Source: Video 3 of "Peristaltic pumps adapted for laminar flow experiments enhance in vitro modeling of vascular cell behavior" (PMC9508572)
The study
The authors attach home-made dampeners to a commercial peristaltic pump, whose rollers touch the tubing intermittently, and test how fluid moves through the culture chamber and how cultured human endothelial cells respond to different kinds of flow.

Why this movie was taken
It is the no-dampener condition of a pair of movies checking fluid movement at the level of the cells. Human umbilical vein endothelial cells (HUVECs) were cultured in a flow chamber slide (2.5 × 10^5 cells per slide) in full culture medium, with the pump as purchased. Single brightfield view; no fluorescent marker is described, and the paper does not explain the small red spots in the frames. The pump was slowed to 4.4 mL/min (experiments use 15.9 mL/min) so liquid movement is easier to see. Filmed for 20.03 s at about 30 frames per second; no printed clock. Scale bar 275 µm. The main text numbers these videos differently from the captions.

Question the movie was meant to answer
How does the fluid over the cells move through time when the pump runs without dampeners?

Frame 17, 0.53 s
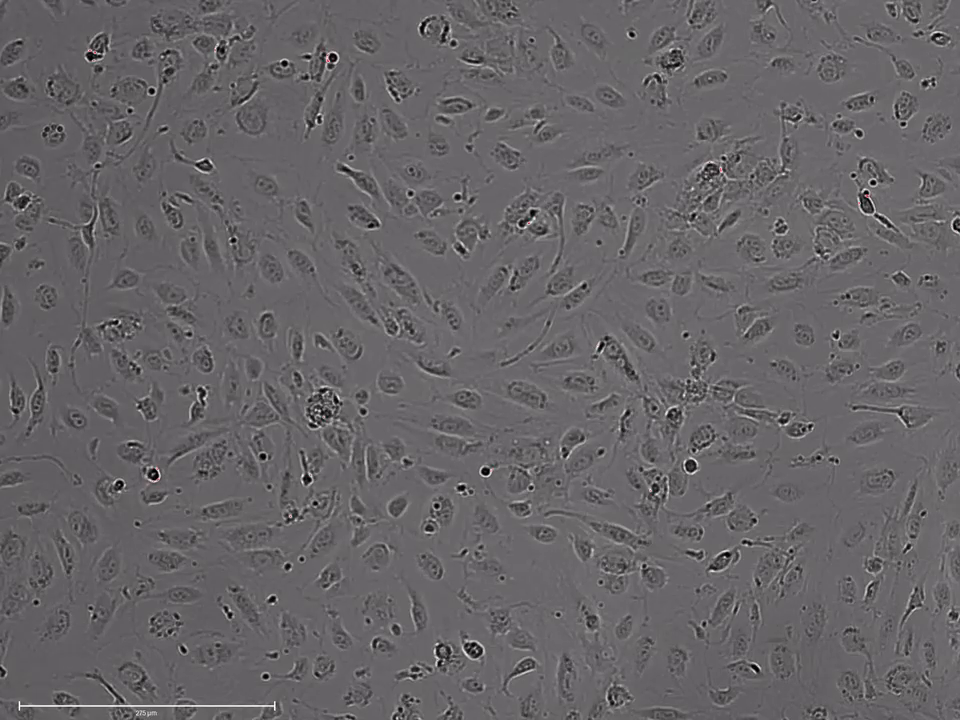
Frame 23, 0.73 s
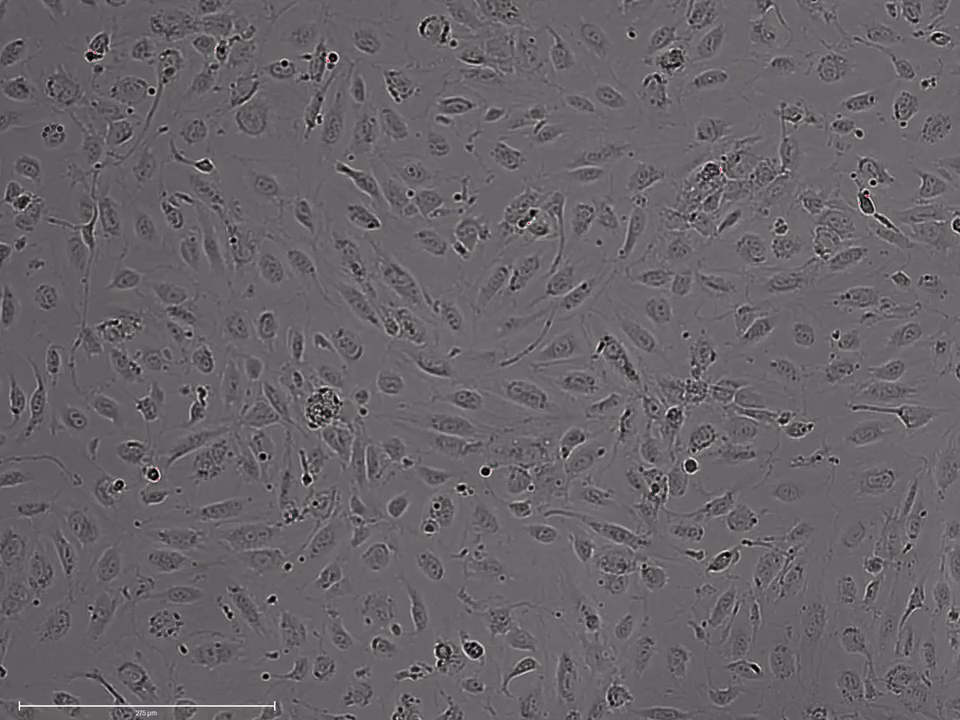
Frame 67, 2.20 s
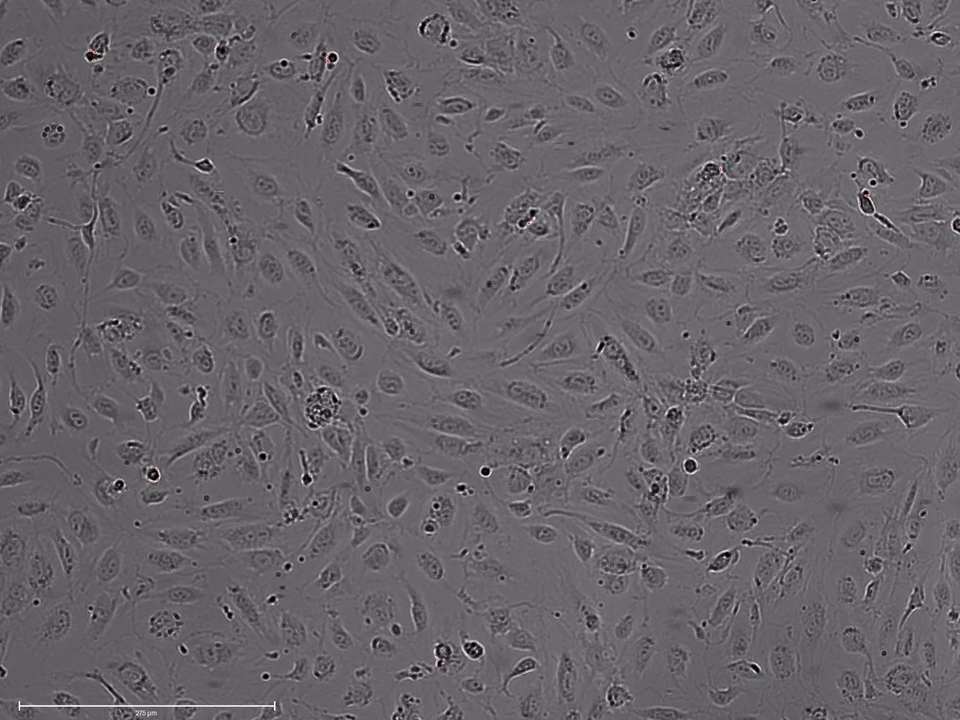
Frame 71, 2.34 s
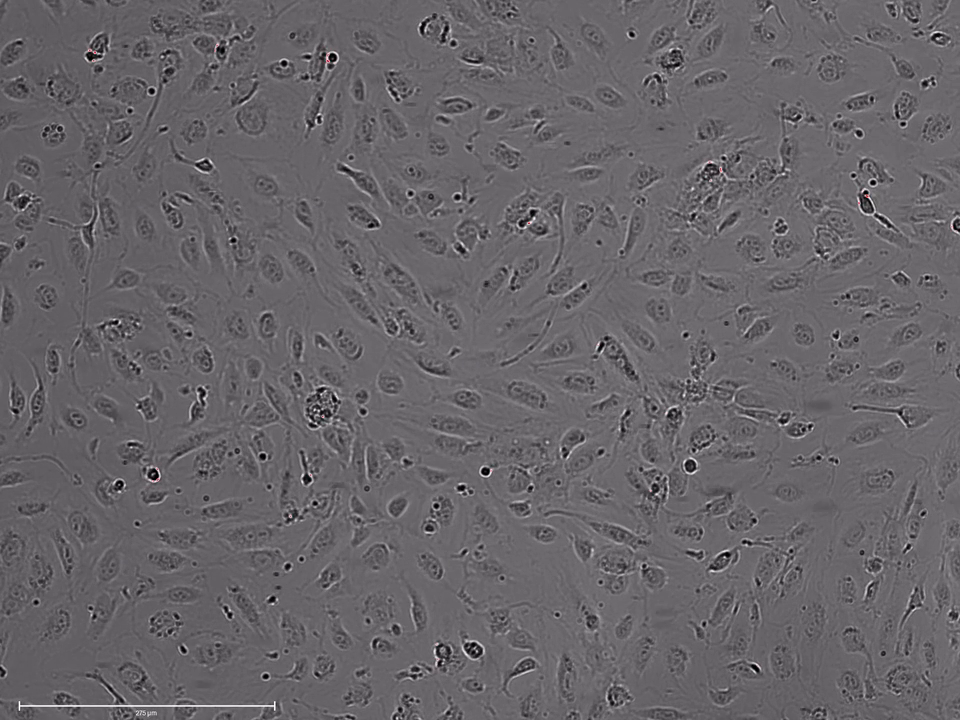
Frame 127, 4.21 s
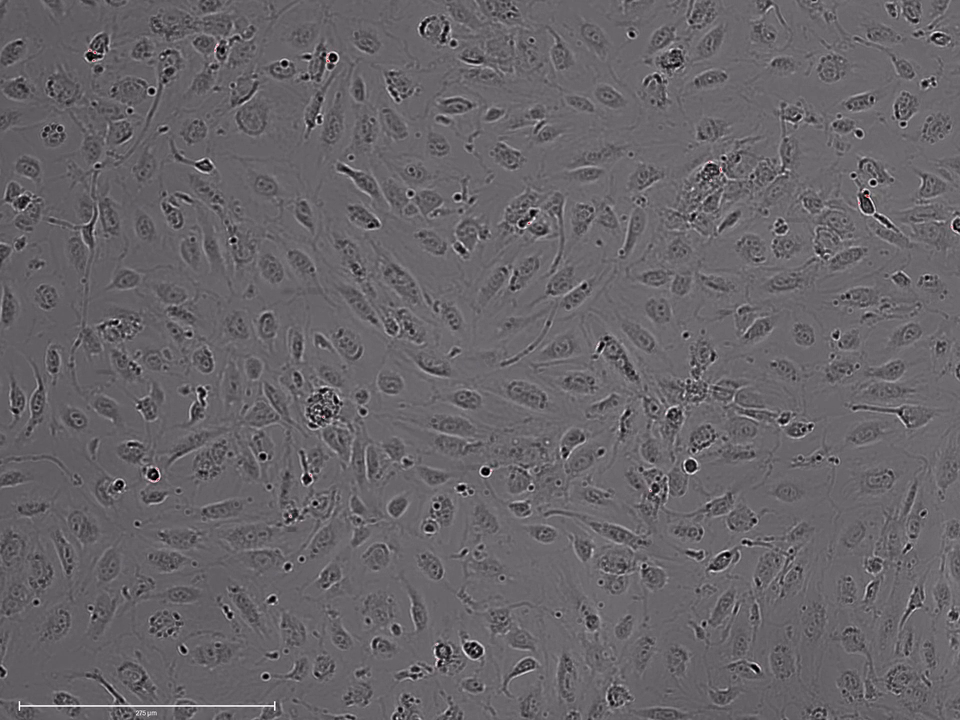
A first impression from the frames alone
One tall granular cell works as a reversible drag gauge inside the culture. Frames: the cell springs upstream by about 0.8-1 µm as forward flow fades, is pushed back over several tenths of a second, and repeats this in all five events with no visible ratcheting, while adjacent nuclei and borders stay put. It begins to move before the fluid has fully stopped, as expected if it follows drag rather than direction alone. Inference: it stands high in the stream on a soft but firm attachment, so its position could give relative drag at cell height in label-free movies. Whether it follows drag instantly or with a viscoelastic delay is unresolved.

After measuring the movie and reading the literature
Loosely held cell sways with each pump pulse
In one movie, a bulky granular cell sits about a micrometre downstream while fluid flows and swings back in all five pump stalls, while four checked flat nuclei and the cell touching it do not measurably move.

What is seen: in one movie, one granular cell sits displaced downstream while medium flows and springs back about 0.95 px (about 1 µm) in all five pump stalls, 3.8-3.87 s apart, with steps of 0.92-1.08 px. Four of four nuclei checked, and the cell touching it, move 0.02 px or less; 150 surrounding patches have a median step of 0.002 px. Frame shift, sharpness and brightness barely change.

What is untested: height, attachment, viability, calibration and a no-flow control. None can be obtained from these files, so 'tall', 'soft but firm' and 'drag gauge' remain inference.

Several results go against the first reader. The cell does not move as a block: its upper half travels 1.63 px and its lower half 0.26 px, and one focal plane cannot tell a tall cell leaning from a half-detached cell swinging sideways. It is not alone: 13 pulse-locked objects pass threshold, nine clearly, and one lies among the neighbours (0.26 px). Flow does not merely fade: suspended particles slow, briefly reverse and recover over about half a second. The resting position creeps downstream before each successive event, 0.16 px in total, so absence of ratcheting is not shown. And position is not a single function of speed: the cell lies further upstream as flow returns than as flow falls at similar speed. A 0.06-0.08 s delay fits only slightly better than none, and video compression could cause it. The sign that displacement begins before flow stops rests on a bin with two particle pairs.

In the dampened movie two objects sway at a 3.9 s period, with lock-in amplitude 0.07-0.13 px against 0.51 px, in step with a particle-speed variation that I did not test for significance. They are different objects, so amplitudes are not calibrated readings.

The best explanation is passive drag on a compliantly held cell (inferred, about 0.85). The paper already plots the stalls, brief reversal and residual ripple in Figure 2 and describes fluid pulsing; I found no mention of cells swaying in the parts read. The nearest papers I opened show flow displacing beads on endothelial cells and bacteria springing back upstream when shear drops. What is left as new is narrow: one label-free loose cell, and smaller objects, sway at each pulse of an undamped pump. It is an ordinary mechanical effect. At most, such objects give a rough, uncalibrated hint of pulsation.

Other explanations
1) Stage, focus or brightness change: rejected (<0.02); nuclei still, sharpness unchanged.
2) Compression: rejected for the displacement (two registration methods, specific objects only); about 0.5 likely for the apparent 0.06-0.1 s lag.
3) Active contraction: unlikely (0.03); starts within one or two kept frames of flow fall, and unrelated bodies move in step. No inhibitor or no-flow test.
4) A side-anchored or half-detached cell, or cell debris, swinging in plane rather than a tall cell leaning: about 0.45; still drag, but not a height readout. Not separable in one focal plane.
5) Refraction by passing particles: rejected; smooth, about 1 s long, repeated.
6) Fluid inertia as cause of lag: unlikely by estimate (viscous time about 0.02 s in a 0.4 mm channel; my calculation).

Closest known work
Nearest opened: PMC5442161 (passages): beads on endothelial cells displaced by imposed shear, giving shear modulus; also cites earlier image-based whole-cell shear strain. Same: flow displaces endothelial material on a compliant base. Differs: beads, steady calibrated flow, thin cells.
PMC3683016 (opened, passages): attached bacteria move downstream as shear rises and back upstream when it drops, through pili. Same reversible spring-back; different organism and tether.
Abstracts only: PMC3555858 (cilia bending or hinging); PMC12910434 (tall versus flat HUVEC nuclei under shear).
Left as new: only that one label-free loose cell, and smaller objects, sway at each pulse of an undamped pump.

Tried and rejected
Automatic long particle tracks failed: only stationary specks linked; replaced by pair matching and one hand-read particle. Dense flow over the whole frame gave many spurious vectors, of both signs, in blank areas, so movers were counted by lock-in. First independent registration crashed, redone. The viscoelastic delay fit gave no secure value. Overshoot or stiffening after restart: too few particles (2-5 pairs per bin).

